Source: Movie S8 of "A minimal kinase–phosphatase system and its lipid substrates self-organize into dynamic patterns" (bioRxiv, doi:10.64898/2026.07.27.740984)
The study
The authors put purified Legionella pneumophila proteins, the PI 3-kinase MavQ and the PI 3-phosphatase SidP, on artificial membranes containing the lipid phosphatidylinositol (PI), and film how proteins and lipids behave. No cells are present.

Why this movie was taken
It is part of the tests of MavQ membrane binding, here without SidP. Silica beads (5 µm) coated with a lipid bilayer (BSLBs; 95% DOPC, 5% PI, trace ATTO 647N PE) are incubated with 50 nM MavQ (25% mEGFP-tagged) and 50 nM mTagBFP2-2xFYVE_Hrs, a probe that binds PI 3-phosphate (PI3P). ATP was added before imaging. Confocal imaging; purple is the bead membrane, orange is MavQ, blue is the PI3P probe. Three panels show the same field: left, MavQ and BSLBs; middle, probe and BSLBs; right, MavQ and probe. The white box marks an area shown in a figure. The printed clock runs from 0 to 240 min over 17 frames. Scale bar 50 µm.

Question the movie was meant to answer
With ATP present, do the MavQ and PI3P probe signals on the beads change over time, and if so how and on which beads?

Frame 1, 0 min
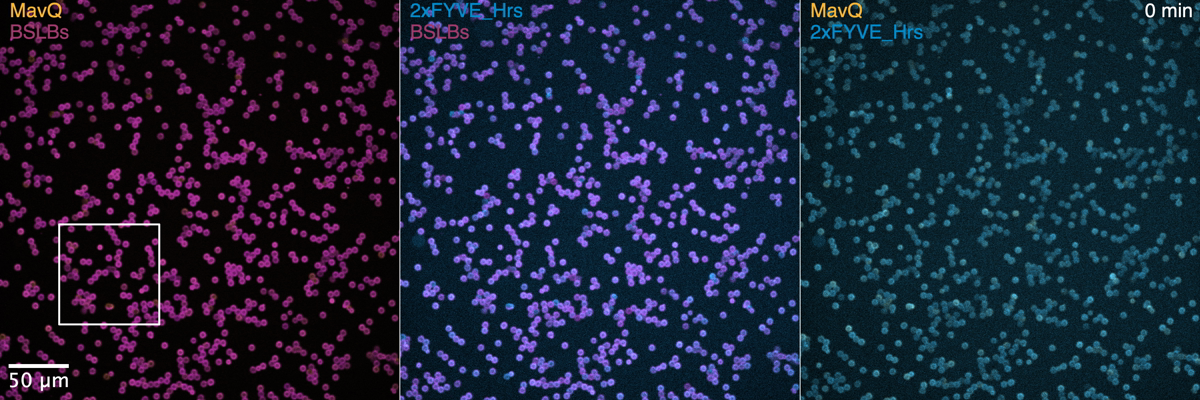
Each silica bead carries its own fluid lipid bilayer, so the field holds hundreds of small membranes that probably exchange little lipid but share one pool of soluble MavQ, probe and ATP. MavQ is a PI 3-kinase: at the membrane it transfers phosphate from ATP to the 3-position of PI, making PI3P. The tandem FYVE domains of Hrs bind PI3P, so probe gathering on a bead reports that lipid, while mEGFP reports where MavQ itself sits. With no SidP to remove the phosphate, product should build up. The experiment asks whether MavQ binding changes as this happens. If PI3P helps hold or recruit MavQ, binding and synthesis would reinforce each other, and beads could switch on at different times.

At clock 0 PI3P is probably already present on nearly every bead, although hardly any MavQ can be seen there. The probe forms a fairly even signal on the beads, about twice the solution background, while most membranes show almost only the lipid dye in the MavQ panel. ATP was added before imaging, so a little MavQ has probably begun working. Crosstalk or nonspecific probe binding is less likely: with non-hydrolysable AMPPCP in a companion movie, most beads show no probe above solution. Roughly one bead in ten already has faint MavQ. A similar minority also occurs with AMPPCP, so these may bind enzyme without needing PI3P, for example through a flawed bilayer.

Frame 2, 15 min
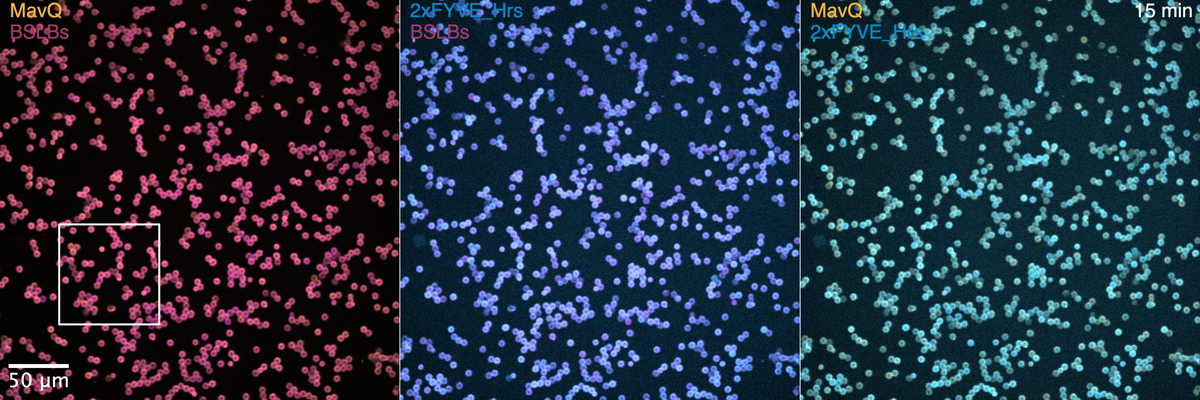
MavQ has now loaded onto nearly all beads, and PI3P has built up further on them: within 15 min mEGFP-MavQ rises from almost nothing to a clear rim across the field, while the FYVE probe, already present at the start, brightens by about half on most membranes. Product was therefore detectable before most of the enzyme arrived. This order fits a few unseen MavQ molecules making PI3P that then recruits more MavQ, with no phosphatase to reverse it. Slow MavQ binding alongside catalysis would look similar at this sampling.

The response is widespread and graded rather than confined to the early MavQ-positive minority, which has gained no lead over other beads; early visible MavQ therefore did not decide which membranes responded. Neighbours still differ in balance, some bright with probe and others relatively MavQ-rich. Overall, though, beads with more MavQ tend to carry more probe, so competition for PI3P is not yet the main pattern. Differences in accessible PI or bilayer quality probably contribute.

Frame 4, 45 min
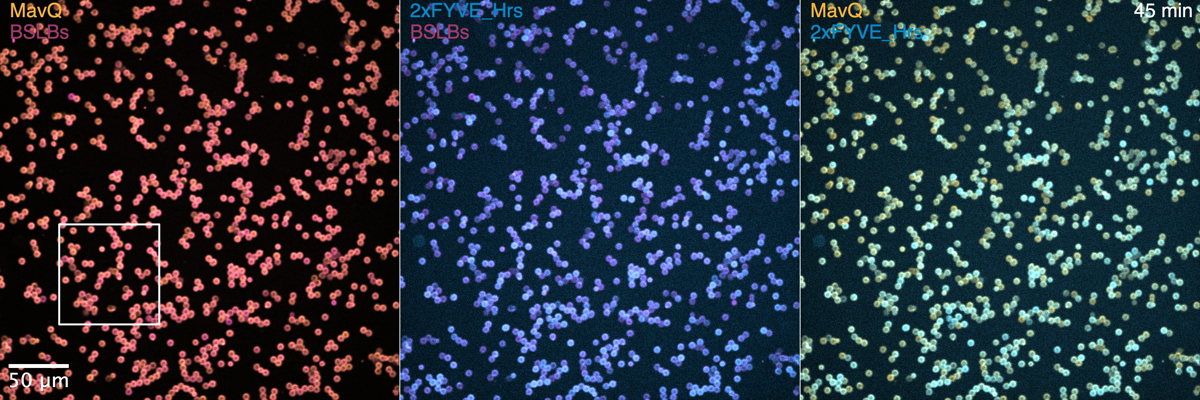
MavQ keeps accumulating on the membranes after the PI3P probe has already loaded, so the two signals are no longer rising together. mEGFP-MavQ climbs on nearly all beads through 30 and 45 min, almost doubling its 15-min level; that loading was only an early stage. Enzyme accumulation that continues after product appears is what PI3P-assisted MavQ recruitment would predict, though slow binding remains possible.

FYVE signal instead falls on most beads, by about a tenth, with the larger losses toward the upper and left parts of the field. Some beads become MavQ-rich while others, often adjacent, keep strong probe alongside MavQ. Without SidP, loss of PI3P is unlikely. Accumulating MavQ may compete with FYVE for PI3P or crowd it off: beads that gain more MavQ tend to lose more probe, but only weakly. Redistribution of a limited probe pool could add to this. Bleaching could dim the probe overall, but not readily explain differences between neighbours. A few membranes still carry little MavQ; those that nevertheless hold a probe rim evidently have PI3P, so PI3P alone does not guarantee full MavQ loading.

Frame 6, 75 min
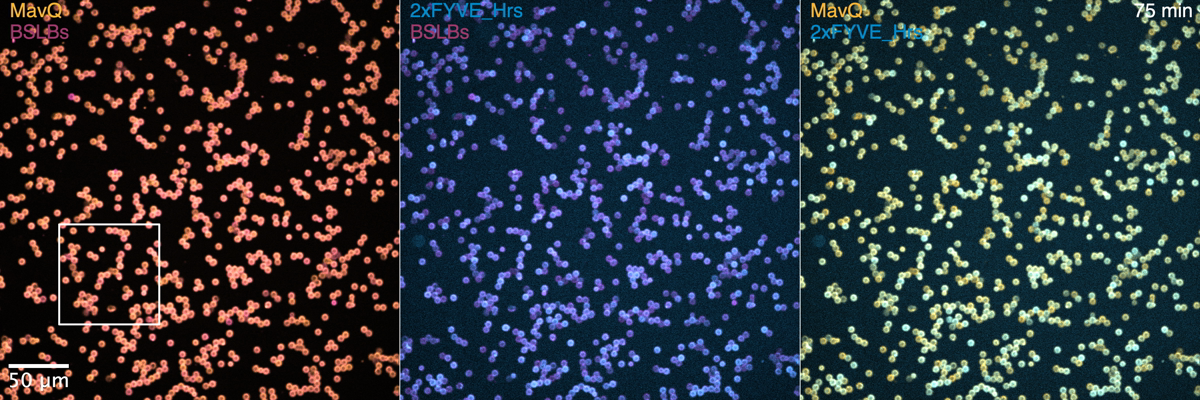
MavQ is still loading onto the membranes, and differences between neighbours are narrowing a little. Between 45 and 75 min mEGFP-MavQ rises by about a quarter on nearly all beads, most of it in the first half of the interval. Slowing would fit bilayers running short of binding sites or soluble MavQ running low, though display saturation could mimic a plateau.

The FYVE probe keeps falling, by about a seventh and on almost every bead, now also in the centre and lower field, so most membranes shift toward MavQ-rich. This spread makes fixed uneven illumination a weaker explanation for the earlier regional bias and suggests those beads were simply ahead. Scattered beads still hold strong probe beside dimmer neighbours, consistent with MavQ competing for or masking PI3P to differing degrees. The link is loose, however: how much MavQ a bead gains barely predicts how much probe it loses. The solution background does not visibly rise as released probe might predict, so bleaching may contribute. A few membranes remain MavQ-poor yet keep a probe rim, so they do not lack PI3P; something else limits MavQ there.

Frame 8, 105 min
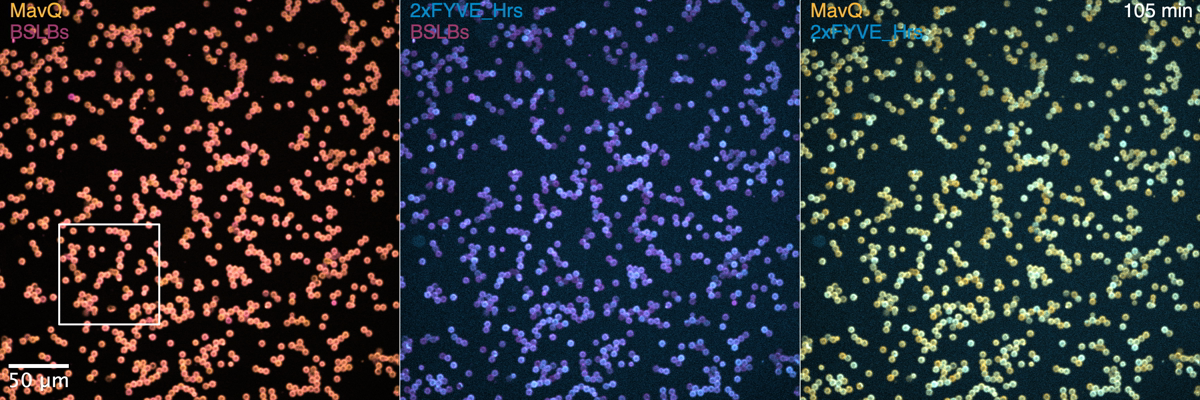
The MavQ-membrane system passes its peak here. From 75 to 105 min mEGFP-MavQ stays high on almost all beads, topping out at about 90 min and then slipping by a few percent. Binding and release are probably close to balance, or free MavQ is running low, although signal near the display ceiling could hide slow loading. MavQ does not leave in bulk as PI is presumably converted, so its binding does not appear to depend on a large remaining pool of unphosphorylated PI.

The FYVE probe dims by about a further tenth, on nearly all beads. The solution background also drops after 75 min, and it falls over similar times in companion movies, so some of this dimming may be instrumental or a loss of free probe. A decline that continues with little MavQ gain weakens displacement by newly arriving MavQ, though MavQ rearranging on the membrane could still mask PI3P. The same scattered beads remain probe-rich beside dimmer neighbours: they probably differ lastingly in accessible PI3P, or bound probe exchanges slowly. The few MavQ-poor membranes also stay poor while keeping some probe, so more time and PI3P are not enough to load them.

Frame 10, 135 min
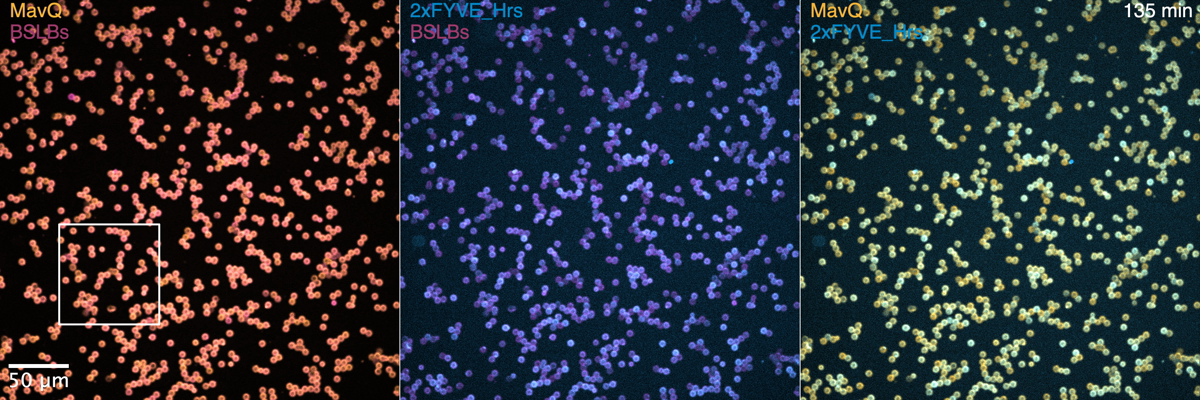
The MavQ-membrane system holds its plateau. From 105 to 135 min mEGFP-MavQ stays high on almost all beads, within a few percent of its earlier level, so the enzyme remains attached, or exchanges evenly with solution, long after its main loading phase. Synthesis itself cannot be read here: PI or ATP may be used up, or catalysis may continue without changing how much MavQ is bound.

The FYVE probe is still falling, but more slowly: it loses about a twentieth, and roughly four beads in five dim. A probe loss that slows along with MavQ loading fits MavQ competing for or masking PI3P. Because it has not stopped, bleaching or slow loss of probe from the membrane remains possible; this interval alone does not choose between them.

The same probe-rich beads still sit beside dimmer neighbours, and the rare MavQ-poor membranes stay poor, which supports lasting differences between individual bilayers.

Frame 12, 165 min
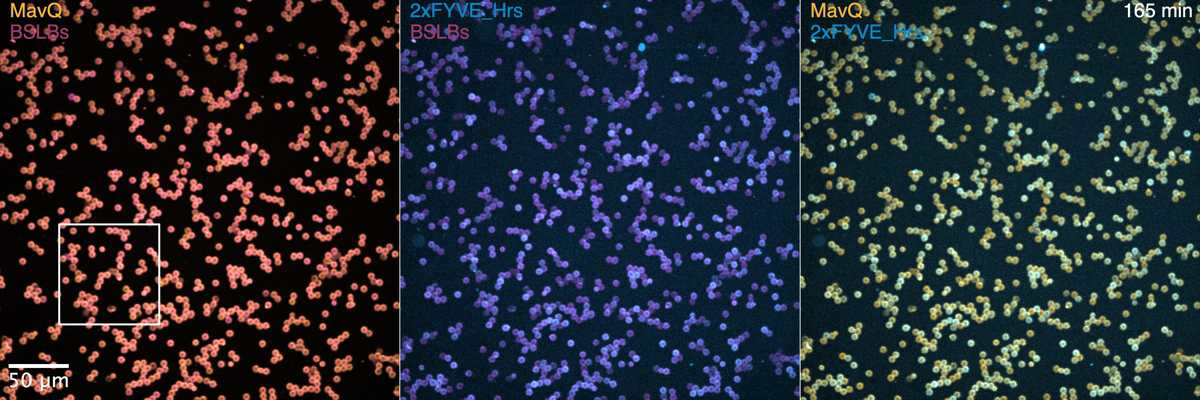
Both proteins now fall together on the membranes. From 135 to 165 min mEGFP-MavQ remains on almost all beads but loses about a tenth of its signal, somewhat more in the upper half of the field, and the FYVE probe drops by a similar fraction, while the lipid dye stays steady. Loss of focus should dim all three, so bleaching or slow net release is more likely. In the companion AMPPCP movie, on the same frame schedule, bead-bound MavQ lost only about 4% over this interval; if exposure was matched, bleaching alone does not account for the loss here. No bead switches off abruptly.

MavQ and probe falling in parallel does not look like MavQ uncovering PI3P on most beads. The lasting rim signal still suggests that PI3P persists, as expected without SidP. Against the trend, a few beads begin to gain probe as whole rims, including a MavQ-poor one in the lower right of the field. These membranes may be taking up probe freed elsewhere, or still making PI3P with little MavQ to cover it.

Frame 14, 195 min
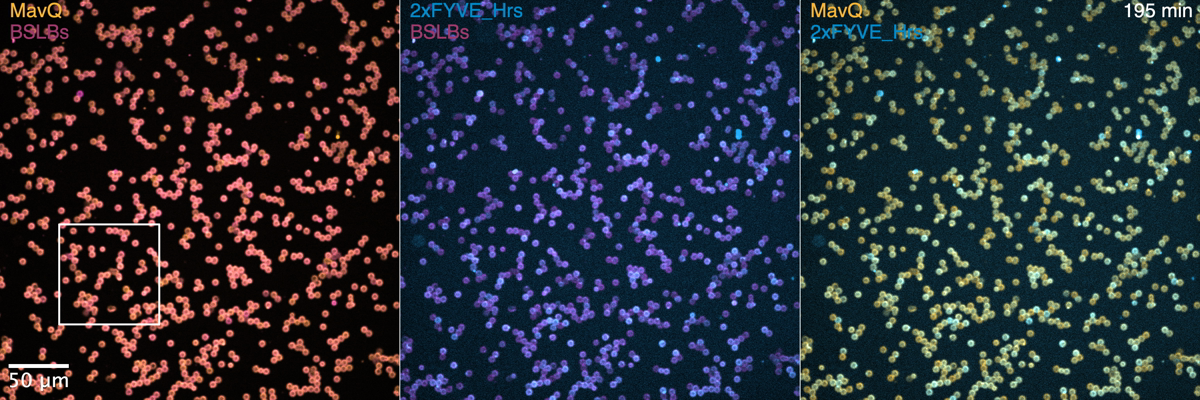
MavQ stays on almost every membrane, and the slow decline of both proteins continues. Between 165 and 195 min mEGFP-MavQ and the FYVE probe each lose about 6% on the typical bead, now also clearly in the lower half of the field, and no bead switches off. Bleaching can contribute, but bead-bound MavQ fell more slowly in the companion AMPPCP movie, so slow net release or depletion of usable protein is at least as plausible.

A handful of beads do the opposite: their FYVE rims brighten steadily while MavQ on them stays low or drops. The clearest are in the lower right, among them a MavQ-poor bead whose probe rises by about a third. These are smooth rims on whole beads, so they probably reflect probe binding to PI3P rather than debris. Probe gathering where MavQ is scarce is what competition between the two proteins would predict, with free or released probe finding uncovered lipid; late PI3P synthesis on those beads is an alternative.

A few very bright, drifting particles also carry probe, some with MavQ too; these are probably protein aggregates or shed lipid.

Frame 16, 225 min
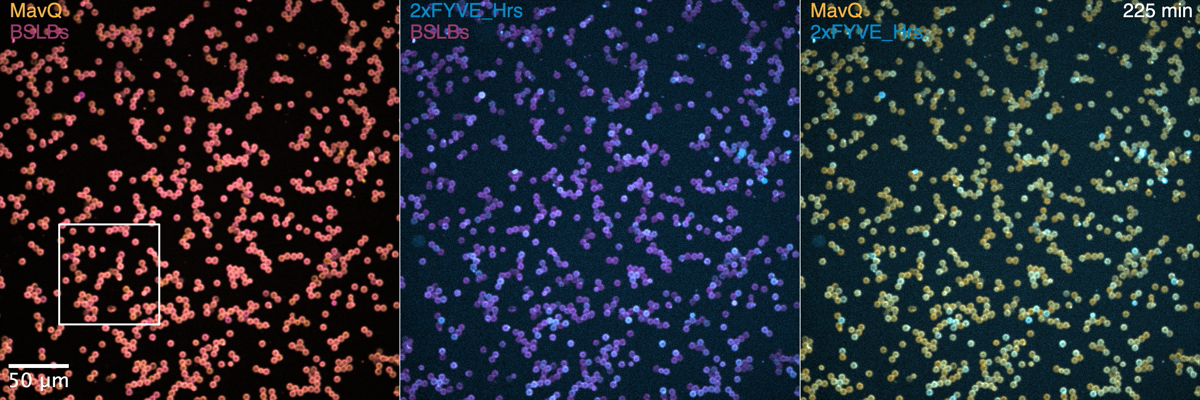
The MavQ-membrane system keeps running down slowly. From 195 to 225 min mEGFP-MavQ remains on nearly every bead but loses about 7%, and the FYVE probe about a tenth on the typical bead, with no abrupt loss anywhere. Bleaching and slow release cannot be separated from labelled protein alone. The rim signal remains, so PI3P very probably persists, though probe binding does not show whether MavQ is still making it.

The scattered beads that have been gaining probe continue to brighten against this trend, so they stand out more sharply from dimming neighbours. The MavQ-poor bead in the lower right now carries about twice the probe it had at 135 min, without gaining MavQ. Uptake of probe where little MavQ covers the lipid fits best, with continued PI3P synthesis as the alternative.

In a bead cluster in the upper right, very bright probe patches appear between 210 and 225 min, close to where a bright particle carrying probe and MavQ lay at 195 min. Such particles have probably lodged among the beads, so I would not read these patches, unlike the smooth bright rims elsewhere, as a change in the membranes.

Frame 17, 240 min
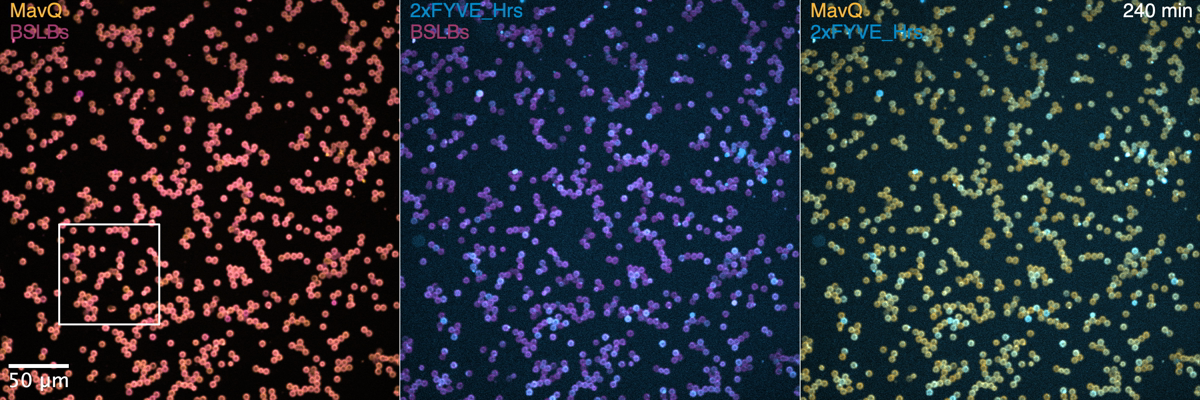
The MavQ-membrane system ends the movie in slow decline rather than at a strict steady state. From 225 to 240 min mEGFP-MavQ and the FYVE probe stay on nearly all beads, losing a few percent each. Very probably PI3P is still present and MavQ still bound, with no phosphatase to undo the product. The few beads that gained probe late remain bright, and at least one MavQ-poor bead is still brightening. The bright patches in the upper-right cluster persist but shift slightly among the beads, which fits lodged aggregates.

Over the whole movie, then, both signals change on almost every bead. The probe is present at the start, peaks at about 15 min and then falls to roughly half; MavQ follows, peaks at about 90 min and ends about a quarter below that. PI3P appearing before visible MavQ fits product helping to recruit enzyme, and AMPPCP blocking most loading in a companion movie supports a need for hydrolysis or PI3P. MavQ masking the lipid from FYVE could explain part of the probe loss, and late probe gain on some MavQ-poor beads fits it, but bleaching and slow release remain possible.

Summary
Each bead is a separate PI-containing bilayer sharing soluble MavQ, FYVE probe and ATP. MavQ should convert PI to PI3P, which the probe reports, and no SidP is present to reverse this. At 0 min the probe already marked nearly every bead, very probably early PI3P, while visible MavQ was limited to a faint minority. By 15 min the probe had risen by about half to its peak and MavQ had begun loading on nearly all beads. MavQ kept loading until about 90 min, in a graded way with no on/off switching, then fell by about a quarter by 240 min. The probe fell from 15 min onward, fastest before about 105 min, and ended at roughly half its peak. From about 150–165 min a few beads, including MavQ-poor ones, gained probe instead. PI3P probably persisted. PI3P appearing before MavQ fits self-reinforcing binding, but this movie does not prove it.

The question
Yes: both signals change, on almost every bead. The probe is on nearly all beads at 0 min, peaks at about 15 min and then declines unevenly to 240 min. MavQ is sparse at 0 min, widespread at 15 min, peaks at about 90 min and declines slowly afterwards. Beads differ in level and in probe-to-MavQ balance; a few stay MavQ-poor although they carry probe, and a handful gain probe late. The movie answers how and where the signals change clearly; 0, 15, 90 and 240 min show it best. On cause, companion movies help: with non-hydrolysable AMPPCP most beads gain neither protein, and with slowly hydrolysed AMPPNP beads switch on one by one, so broad loading needs ATP hydrolysis or PI3P. They do not settle what the probe decline means.

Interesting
1. Probe falls from 15 min while MavQ still rises, then both fall together. MavQ may compete with FYVE for PI3P, but the bead-by-bead link is weak, and in the AMPPNP movie probe and MavQ rise and stay high together. That also argues against strong bleaching if exposures matched. Low to moderate confidence in masking. Test: add unlabelled MavQ to PI3P beads preloaded with probe, vary the imaging interval, and measure PI3P chemically.

2. From about 150–165 min a few beads gain smooth, bright probe rims while neighbours dim; one MavQ-poor bead roughly doubles its probe by 240 min. Released probe may settle where little MavQ covers PI3P, or synthesis may continue there. The event is clear; its cause is uncertain. Test: track single beads with FRAP of both proteins, and add fresh probe late.

3. Probe marks PI3P before MavQ is visible, and beads with early MavQ gain no lead over the rest. A similar MavQ-positive minority exists with AMPPCP, so early visible MavQ may be PI3P-independent binding rather than the seed of loading. Moderate confidence. Test: image every few seconds from ATP addition, using catalytically dead MavQ and beads seeded with graded PI3P.

